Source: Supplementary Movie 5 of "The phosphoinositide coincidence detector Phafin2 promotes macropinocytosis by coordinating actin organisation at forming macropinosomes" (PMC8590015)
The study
The authors film cultured human cells taking up extracellular fluid by macropinocytosis, in which membrane ruffles close into large vesicles (macropinosomes). They ask where and when the PH and FYVE domain protein Phafin2 is found during this process, which membrane lipids (phosphoinositides) it depends on, and what it does.

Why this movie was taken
It is part of the tests of which enzymes supply the lipid PtdIns3P to which Phafin2 can bind. The cell expresses Phafin2-GFP (green, the only channel) and is treated with SAR405, an inhibitor of the class III PI3-kinase VPS34, which makes PtdIns3P. The cells are most likely hTERT-RPE1, the paper's standard line, normally stimulated with HGF just before imaging; neither is stated for this movie. Dose and time of SAR405 addition are not given; the label is already present at 0 s. Single panel, deconvolved live fluorescence imaging, one image every 5 s, 0 to 295 s. Scale bar 10 µm. No untreated cell is shown.

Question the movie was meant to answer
When VPS34 is inhibited, where in the cell is Phafin2 seen, on which structures, and how does this change over time?

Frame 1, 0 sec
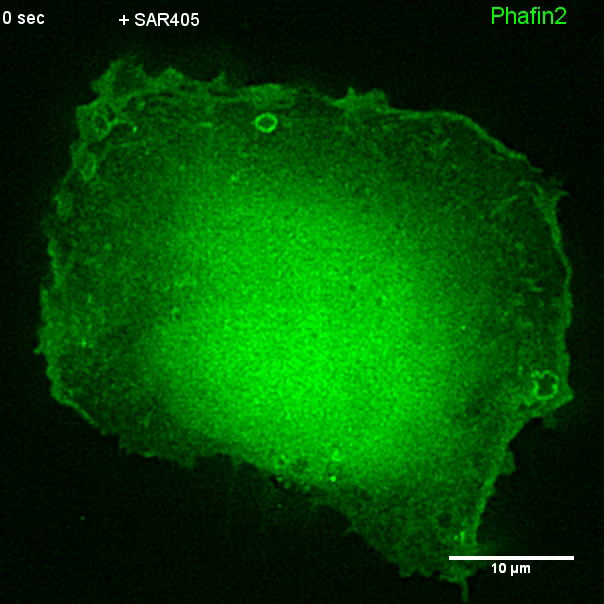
This cell drinks extracellular fluid by macropinocytosis: actin pushes the plasma membrane into ruffles, the ruffles fold into cups, and the cups close into macropinosomes that move inward and mature. Phosphoinositides mark each stage. PtdIns3P typically builds up on endosomal membranes, mostly made by VPS34, though other enzymes can also supply it, for example by dephosphorylating PtdIns(3,4)P2. Phafin2 can read such lipids through its PH and FYVE domains, so blocking VPS34 with SAR405 asks which Phafin2-bearing membranes depend on that enzyme.

Phafin2 is already on selected membranes despite the inhibitor. A sharp ring about 1.7 µm across lies just inside the margin, and a slightly larger, crumpled one lies near the opposite corner; both are probably young macropinosomes, the crumpled one perhaps still being squeezed by cortical actin. Fainter loops within the ruffled edge could be cups or freshly closed vesicles, which one plane cannot separate. Signal along ruffles may be bound protein or simply cytosol and folded membrane. Most Phafin2 looks cytosolic, brightest where the cell is thick, and few distinct endosome-like rings or spots stand out deeper inside. That would fit lost VPS34-made PtdIns3P, but cytosolic haze could hide them, and no untreated cell is shown. How long the rings keep Phafin2 is the next test.

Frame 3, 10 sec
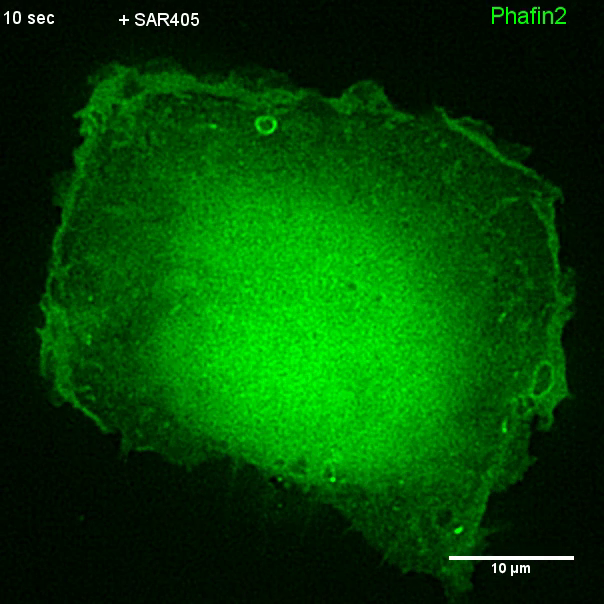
The two young macropinosomes begin to diverge. The round one stays just inside the margin and keeps its Phafin2 through all 10 s, so whatever holds the protein there survives VPS34 inhibition for at least this long. This could be PtdIns3P from another source, residual PtdIns3P, or another lipid read by the PH domain.

The crumpled one loses its indentations within 5 s, then becomes a smooth oval with a fainter rim. Its membrane was probably dented by cortical actin that has since let go; the fading suggests Phafin2 is leaving, though tilt out of the plane would look similar.

The faint loops in the ruffled corner vanish over 5 to 10 s without brightening or moving inward. They were therefore more likely ruffle folds or cups that reopened than sealed vesicles, although loss of focus is possible. Ruffling itself continues, with new veils spreading along several edges, so VPS34 inhibition has not stopped this actin-driven step.

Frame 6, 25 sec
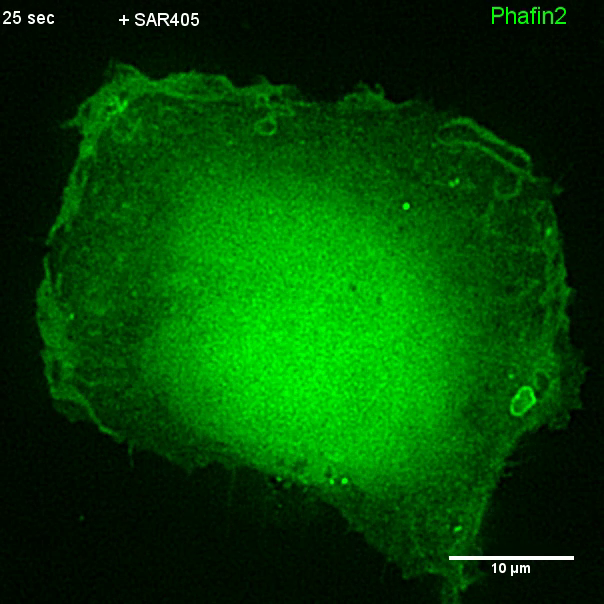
Phafin2 binding to macropinosomes in this inhibited cell is proving transient and renewable: one vesicle loses the protein as another gains it. The smooth oval is down to a partial outline by 25 s. The round macropinosome, still under the margin, is partway through the same change: its rim falls from about 2.6 times the surrounding cytosol at 10 s to about 1.6 times at 25 s, yet remains a complete ring. Because the outline persists, gradual dissociation is likelier than rupture or fusion back with the surface, though focal drift could contribute. The binding lipid is probably being converted.

Beside the fading oval, a second, crumpled vesicle about 2 µm across becomes distinct by 15 s and brightens over the next 10 s as its folds relax. Both are visible together, so this is fresh recruitment, probably to a newly closed macropinosome still pressed by cortical actin. It argues that acute VPS34 activity is not required for this early binding, provided SAR405 is fully effective.

Ruffles keep folding; a long paired fold along the opposite margin may be an open cup.

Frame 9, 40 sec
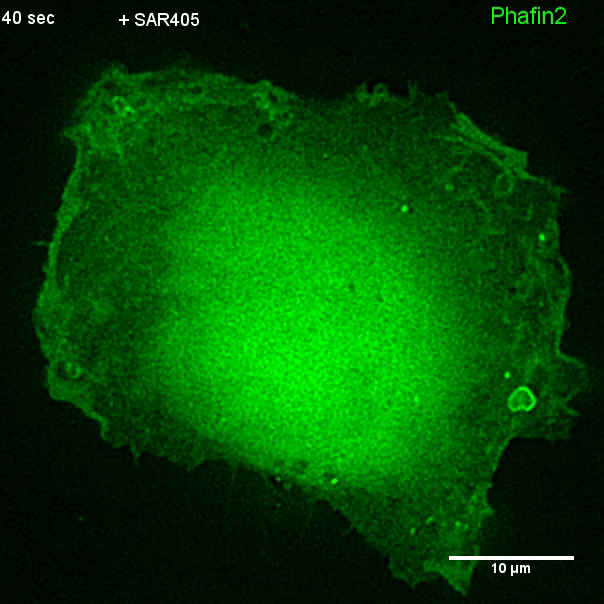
The round macropinosome has now shed its Phafin2 without being lost. Its rim is still readable at 30 s, then drops within about 5 s, leaving by 40 s a dark lumen of similar size that excludes cytosolic Phafin2. This supports dissociation over rupture or fusion with the surface, and suggests that the lipid holding the protein was turned over quickly. The oval at the other side also loses its outline by 30 s, and a faint darker patch in its place suggests that it too survives without Phafin2.

The brighter vesicle beside it keeps a strong rim through the whole interval, at least 25 s after it appeared, so early binding still persists under SAR405. It has not simply relaxed: its membrane folds into three lobes at 30 s and is heart-shaped by 40 s. Cortical actin probably still presses on it, or its membrane is slack.

The paired fold narrows without yielding a bright vesicle, favouring ruffle collapse. Faint small loops beside it and at the opposite margin could be newly closing macropinosomes.

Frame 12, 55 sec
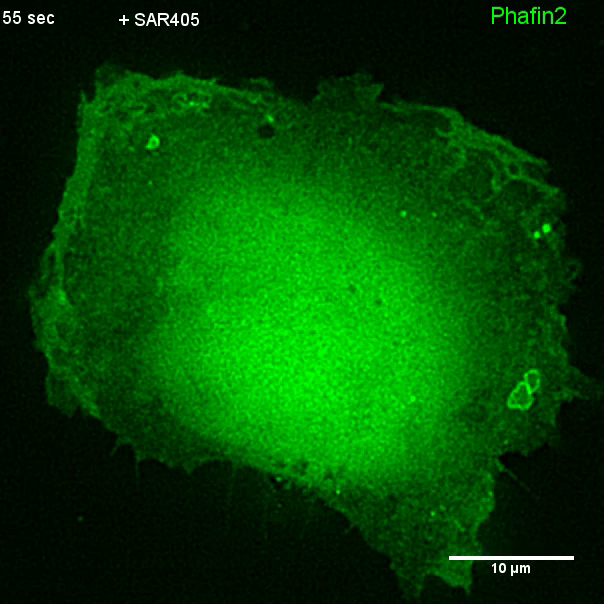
Phafin2 appears to return to a macropinosome that had shed it. Where the oval faded beside the heart-shaped vesicle, a darker lumen gains a partial outline at 45 s, a complete ring about 2 µm across at 50 s, and by 55 s a smaller, brighter rim of about 1 by 2 µm that nearly matches its neighbour. Its position and size fit the old oval better than a newly closed vesicle, although refocusing or a new vesicle arriving there could look similar. Rebinding under SAR405 would need residual VPS34 activity or another lipid; a shrinking, folding membrane would also look brighter. The two vesicles touch but have not visibly fused, and the heart-shaped one has held Phafin2 for about 40 s.

A smaller vesicle, about 1 µm, appears inward of the ruffled corner by 50 s with a short tail, which is gone at 55 s while the body brightens. The tail was perhaps a membrane fold or tubule being drawn in. Two compact, very bright Phafin2 spots sit near the side margin above the heart-shaped vesicle; they could be collapsed vesicles or small carriers.

The dark lumen of the round macropinosome persists without a rim so far.

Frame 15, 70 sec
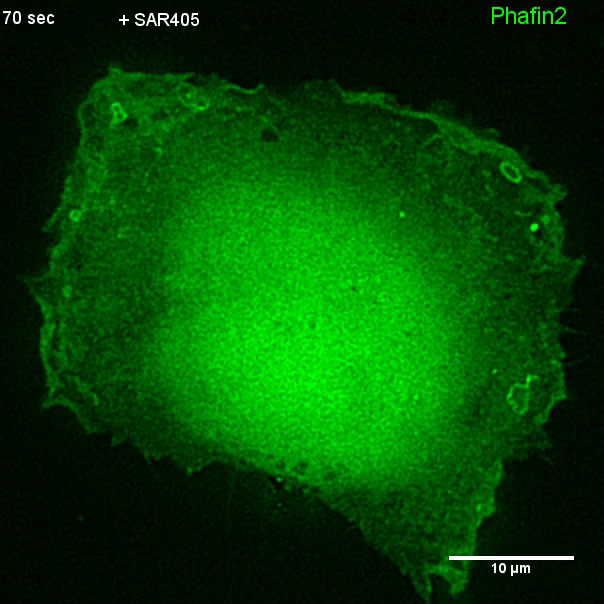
Phafin2 is now being recruited to several new vesicles at once, while older ones lose it, so the early binding step keeps repeating under SAR405. Beneath the ruffled margin opposite, an oval about 1 by 1.7 µm goes from a faint outline at 60 s to a clear ring by 70 s. A crumpled vesicle forms in the other ruffled corner, and a ring just under 1 µm appears along the adjacent edge by 65 s. All three lie close to ruffles, as expected for just-closed macropinosomes.

The small vesicle inward of that corner opens into a ring, thins, and is essentially gone at 70 s, after roughly 15 to 20 s. Phafin2 probably left it, but it is too small to show a clear dark lumen, so movement out of plane remains possible.

The heart-shaped vesicle dims after about 55 s, so binding times vary. The re-ringed oval touching it shrinks to a bright blob at 60 s and an irregular hook on its outline by 65 to 70 s. It is probably collapsing, or fusing with its neighbour, soon after Phafin2 came back.

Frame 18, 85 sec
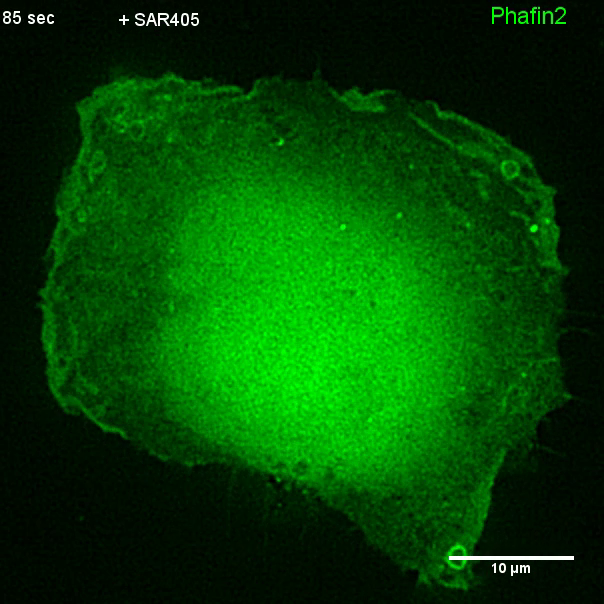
Phafin2 appears to return to a second macropinosome that had lost it. The dark lumen under the upper margin, which can be followed as the first round macropinosome, gains a faint rim at 75 s and a clear oval one at 80 s. Rebinding under SAR405 would imply residual VPS34 activity or another lipid source. By 85 s only a bright crescent beside a small dark spot remains, so the vesicle has probably shrunk, though fusion or departure from the plane is possible. The re-ringed oval on the other side has likewise dwindled, from a hook to a compact spot by 75 s. In both, Phafin2 came back just before the vesicle shrank, so the brighter rim may partly reflect folding membrane.

Early recruitment also continues: at the tip of the cell's tail, ruffle folds give way to a ring by 80 s, which is round and bright at 85 s, about 1.5 µm across, probably a newly sealed macropinosome.

The heart-shaped vesicle smooths into one faint ring at 80 s, favouring a single or fused compartment, then fades to a broken arc at 85 s. The oval under the opposite margin keeps Phafin2 while rounding up.

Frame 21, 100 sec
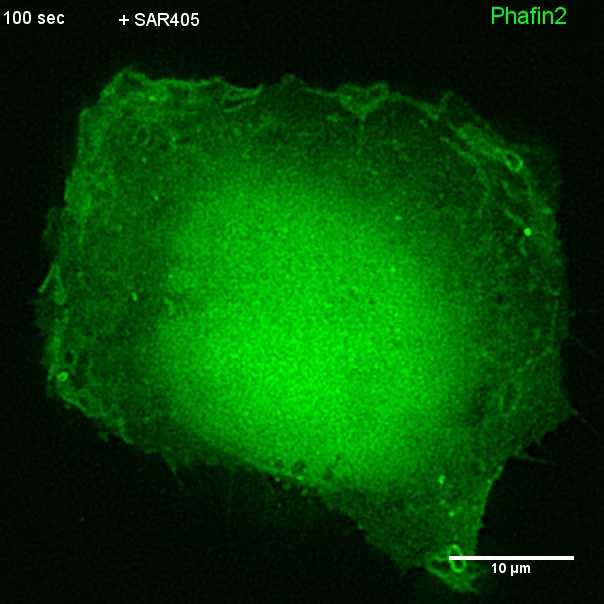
Phafin2 keeps its hold on the two brightest young macropinosomes while leaving fainter ones, so membranes in the same inhibited cell still differ in their binding state. The tail vesicle stays strongly ringed for the full 15 s, with a rim nearly twice the cytosol level, but is squeezed from a circle into a kinked oval about 1 by 2 µm, probably by cortical actin; a fainter loop beside it by 100 s may be a neighbouring cup or vesicle. The one under the ruffled margin has kept its ring for at least 30 s and flattens again, so the pressure on it probably fluctuates.

In the opposite ruffled corner, the crumpled vesicle fades by 95 s, and the ring nearest it thins and breaks up by 100 s, fitting Phafin2 release or loss of focus. The heart-shaped vesicle keeps a weak oval outline at 90 to 100 s, so it has dimmed rather than disappeared. The crescent left by the re-ringed round macropinosome is gone by 90 s, so that second binding lasted only about 15 s.

A small ring under 1 µm across brightens at the lower side margin by 100 s, probably a new macropinosome. Along the upper margin, a ruffle opens into a wedge with an inward stalk, perhaps a cup.

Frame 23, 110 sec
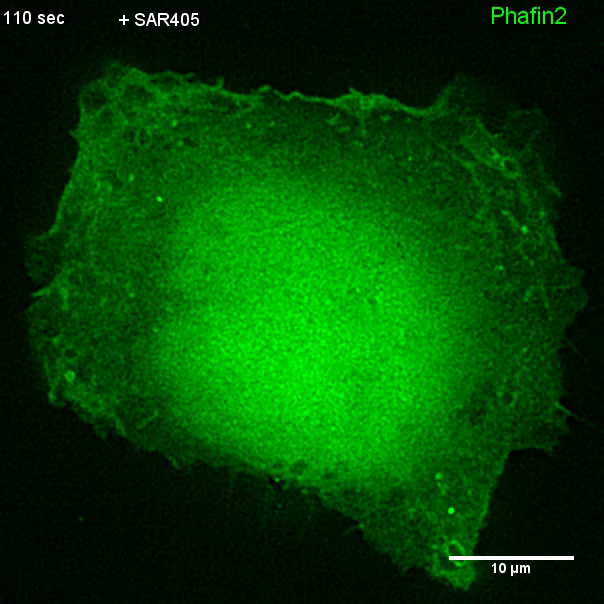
Phafin2 is now leaving the macropinosome under the ruffled margin while the vesicle itself survives. It dims by 105 s, about 35 s after its ring became clear, and is a rounder, faint ring around a dark lumen by 110 s. Release of Phafin2, probably as its lipid is turned over, fits better than rupture, although a slight focus shift could add to the fading. The tail vesicle does not follow: about 30 s after it was first bright, its rim has fallen only slightly, from about 2 to 1.8 times the surrounding cytosol, while the vesicle stays a tilted oval. Release is therefore set vesicle by vesicle rather than by a change across the cell.

The small vesicle at the side margin keeps its Phafin2 and moves about 0.5 µm inward, supporting a sealed macropinosome. The upper-margin wedge flattens into the edge without leaving a ring, so it was more likely a ruffle fold than a productive cup. A compact Phafin2 spot near the opposite side margin is still bright at 110 s, where such spots have been seen for well over a minute; it may be a collapsed vesicle or a small carrier, but is too small to class.

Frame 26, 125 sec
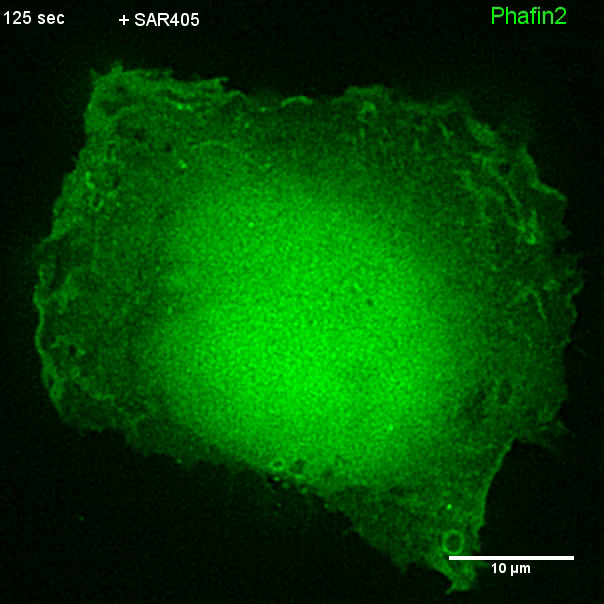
Phafin2 binding keeps starting and ending vesicle by vesicle under SAR405. The tail macropinosome rounds into a ring about 1.5 µm across and moves nearly 1 µm inward; its rim weakens, from about 1.8 to 1.6 times the cytosol, but is still clear at 125 s. Binding there has lasted at least 45 s and continues after the vesicle rounds up. The macropinosome under the ruffled margin and the small one at the side margin lose their distinct rings by about 120 s. The first of these leaves a dark, rimless lumen, so Phafin2 has left a surviving vesicle.

Fresh recruitment appears inside the upper side margin, where small crumpled rims emerge at 120 s and remain at 125 s. A small loop beneath a folding ruffle on the upper margin at 125 s could be a vesicle or just a fold.

At the lower margin, one of two long-lived dark lumens gains a rim at 125 s while its neighbour does not. This could be delayed recruitment or rebinding, but rests on one frame.

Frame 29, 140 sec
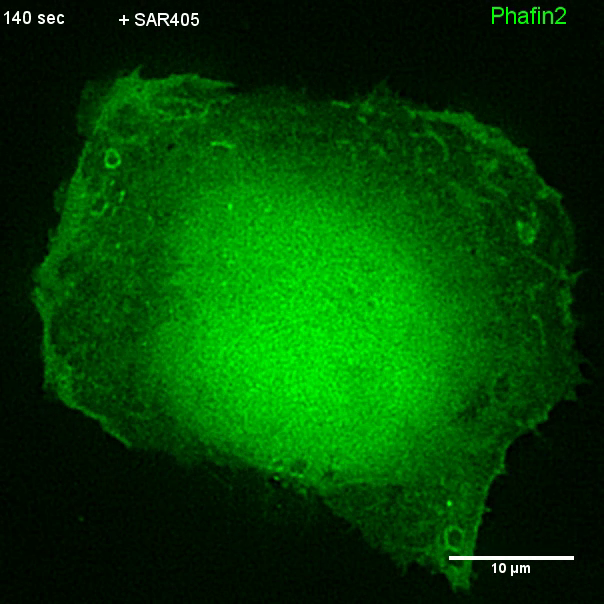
Phafin2 loads strongly onto another young macropinosome under SAR405, and the vesicle rounds up as it does so. Inside the upper side margin, the crumpled rim seen at 125 s becomes a slender oval at 130 s and a bright ring about 1.4 µm across by 140 s. It was probably flattened by cortical actin, so Phafin2 binding here starts before rounding and outlasts it. A neighbouring oval, clear at 130 s, is an incomplete, crumpled outline around a lumen by 140 s, with compact spots beside it; it may be tilted, squeezed or losing protein.

At the lower margin, the rim strengthens at 130 s, then weakens to a partial outline by 140 s. That late binding was real, since it spans several frames, and the adjacent dark lumen still has none. The tail macropinosome remains ringed, now for about 60 s.

In the opposite ruffled corner, folds gather into a crumpled pocket that persists from 130 s, a cup or new macropinosome. A membrane fold near the thick cell body brightens and shortens without forming a ring. The upper-margin loop is gone by 130 s, so it was probably just a ruffle fold.

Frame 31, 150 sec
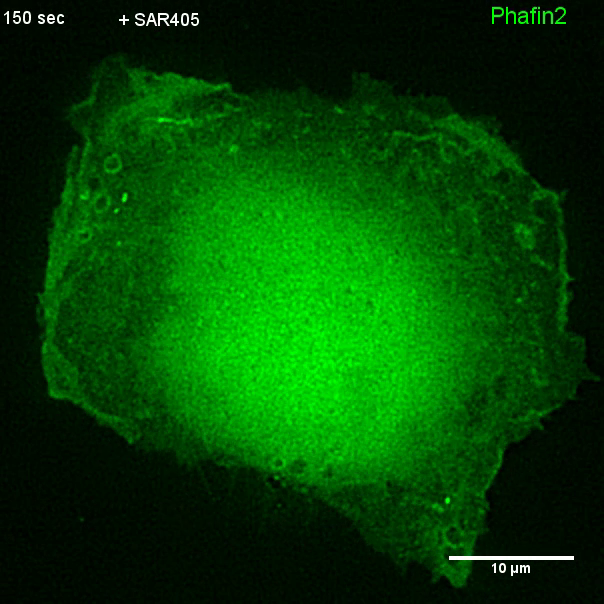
Phafin2 is now on a small cluster of macropinosomes inside the upper side margin, so early binding keeps recurring under SAR405. The incomplete outline beside the first ring closes into an oval by 145 s and a ring about 1.2 µm across by 150 s, so it was a crumpled vesicle rather than one breaking up. Another ring, about 1 µm across, appears below it at 150 s. An adjacent dark lumen has no clear rim; it may be a vesicle before recruitment or after release. The older bright macropinosome becomes rounder and dimmer, suggesting that release has begun. Compact Phafin2 spots beside the cluster could be tiny vesicles or membrane remnants.

At the lower margin, a small weak ring is still readable, while its neighbour stays bare. The tail vesicle dims to about 1.4 times the cytosol but remains ringed after about 70 s. In the opposite ruffled corner, the crumpled pocket compacts by 145 s, then shows an irregular rim, consistent with a closing cup or a squeezed macropinosome. Under the margin beside it, the macropinosome that lost its ring is still a dark, rimless lumen about 30 s later.

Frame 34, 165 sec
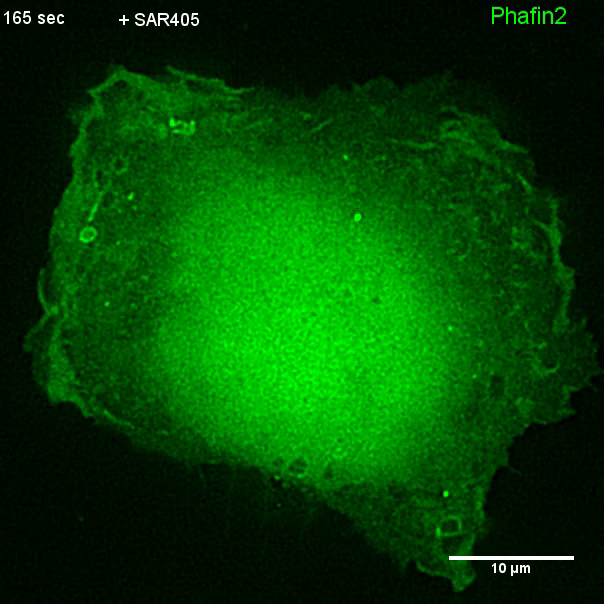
Phafin2 passes from older to younger macropinosomes within the same cluster, which argues that each vesicle's own lipid state controls binding. The vesicle I saw first at 150 s gains a strong rim by 155 s, then holds it and rounds up to about 1.3 µm, while the two rings above it fade to weak outlines around intact lumens. A focus shift alone would not brighten one and dim its close neighbours. Between them a thin line forms at 160 s and becomes a rod about 2 µm long, perhaps a tubule or a flattened vesicle seen edge-on.

In the nearby ruffled corner, a linear fold brightens and crumples into a two-lobed outline about 2 µm wide, probably a squeezed, newly forming macropinosome recruiting Phafin2 despite SAR405. The tail vesicle is still ringed after about 85 s, now angular, so binding times differ widely. The crumpled pocket in the opposite corner breaks into arcs, favouring an unproductive cup. A compact Phafin2 spot appears over the thick cell body at 160 s; its identity is unclear.

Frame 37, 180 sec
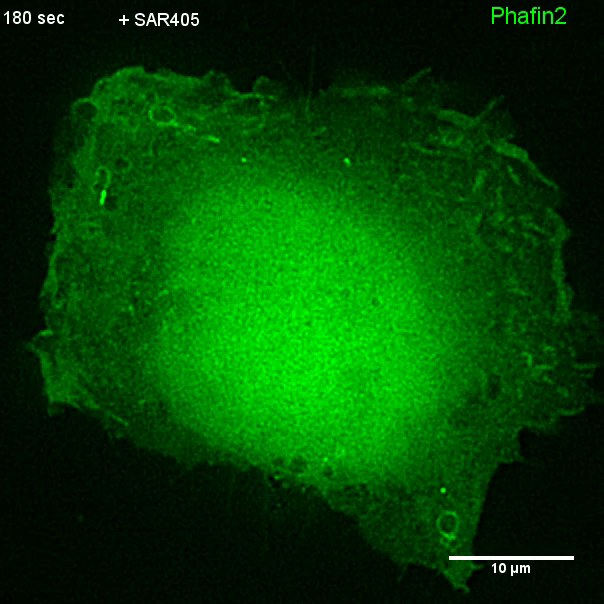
Phafin2 keeps cycling on and off vesicles under SAR405. The macropinosome that was brightest at 140 s is now a dark lumen with almost no rim by 180 s, a clear case of release from a vesicle that survives. The bright ring at the bottom of the cluster dims by 175 s and is gone by 180 s, about 25 s after it became strong; with no clear dark lumen left yet, either release or departure from the plane could explain this.

The rod shortens to about 1.2 µm and intensifies while joining the rim of the fading macropinosome above, which regains a hook-shaped outline. It is now more likely a tubule on that vesicle, or membrane pressed against the adjacent dark lumen, than a separate flattened vesicle. A tubule would suggest membrane retrieval, but none is seen to detach.

In the ruffled corner, the two-lobed outline stretches into a strip as an angular rim opens beside it at 175 s and rounds to about 2 µm by 180 s, probably a newly closed macropinosome or an unfolding lobe of the same compartment.

The tail vesicle rounds up again after about 100 s, and its rim strengthens to about 1.7 times the cytosol with a small loop beside it. Its binding therefore does not decline steadily; rounding, refocusing or renewed loading could each explain the gain. The spot over the cell body has gone by 170 s.

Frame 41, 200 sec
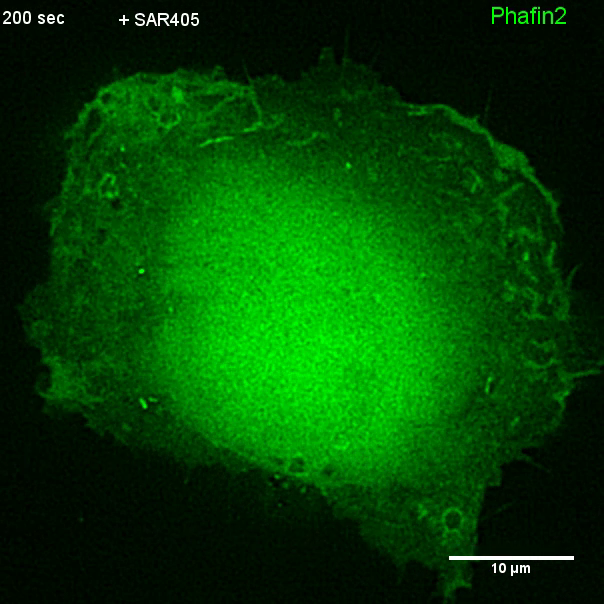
Phafin2 membranes near the upper side margin are being remodelled, and the bright rod seems to be taken back into its macropinosome rather than shed. It shortens to a spot at the end of the vesicle's outline by 190 s, and by 200 s a dimmer, irregular ring about 1.5 µm long remains. That weakens my retrieval-tubule idea and favours a folded membrane lobe relaxing, although rotation out of plane is possible. The adjacent dark lumen still lacks a rim, so the rod was not simply its edge. A smaller dark lumen appears from 185 s about 1 µm inward of where the bottom ring faded, perhaps the same vesicle without its Phafin2.

In the ruffled corner, the new vesicle keeps Phafin2 until 190 s while flattening, then dims and becomes angular. Rounded pockets at the nearby edge show only faint outlines, perhaps open cups or vesicles before recruitment.

The tail macropinosome is brightest again at 185 s, nearly twice the cytosol, and dims somewhat by 195 to 200 s, but keeps its ring and lumen after about 120 s. A compact Phafin2 spot appears inward of the cluster at 190 s and persists; it could be an endosome or a shrunken macropinosome.

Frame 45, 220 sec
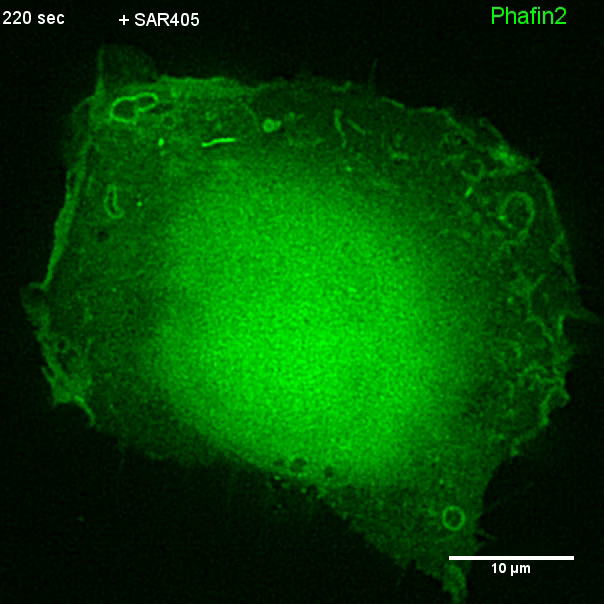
Two neighbouring macropinosomes acquire Phafin2 together and appear to merge, so early recruitment stays strong under SAR405. The faint pockets at the ruffled corner, which I could not class at 200 s, are rimmed by 205 s and touch by 210 s. The wall between them then opens, leaving one bright, waisted outline nearly 4 µm long by 220 s. Fusion of young macropinosomes is likely, but two lobes of one folded compartment would look similar. Across the cell, open ruffle arcs at 200 s draw together into an irregular ring about 3 µm across by 205 s, which persists, probably a cup closing into another macropinosome.

The older vesicle near the upper side margin flattens into a slender oval while Phafin2 spots appear beside it; these may be budding carriers or merely passing vesicles. A fold nearby shortens and brightens into an isolated rod, perhaps a flattened vesicle seen edge-on. The tail macropinosome brightens again to about twice the cytosol and is clearly ringed after about 140 s, so its binding fluctuates while it persists.

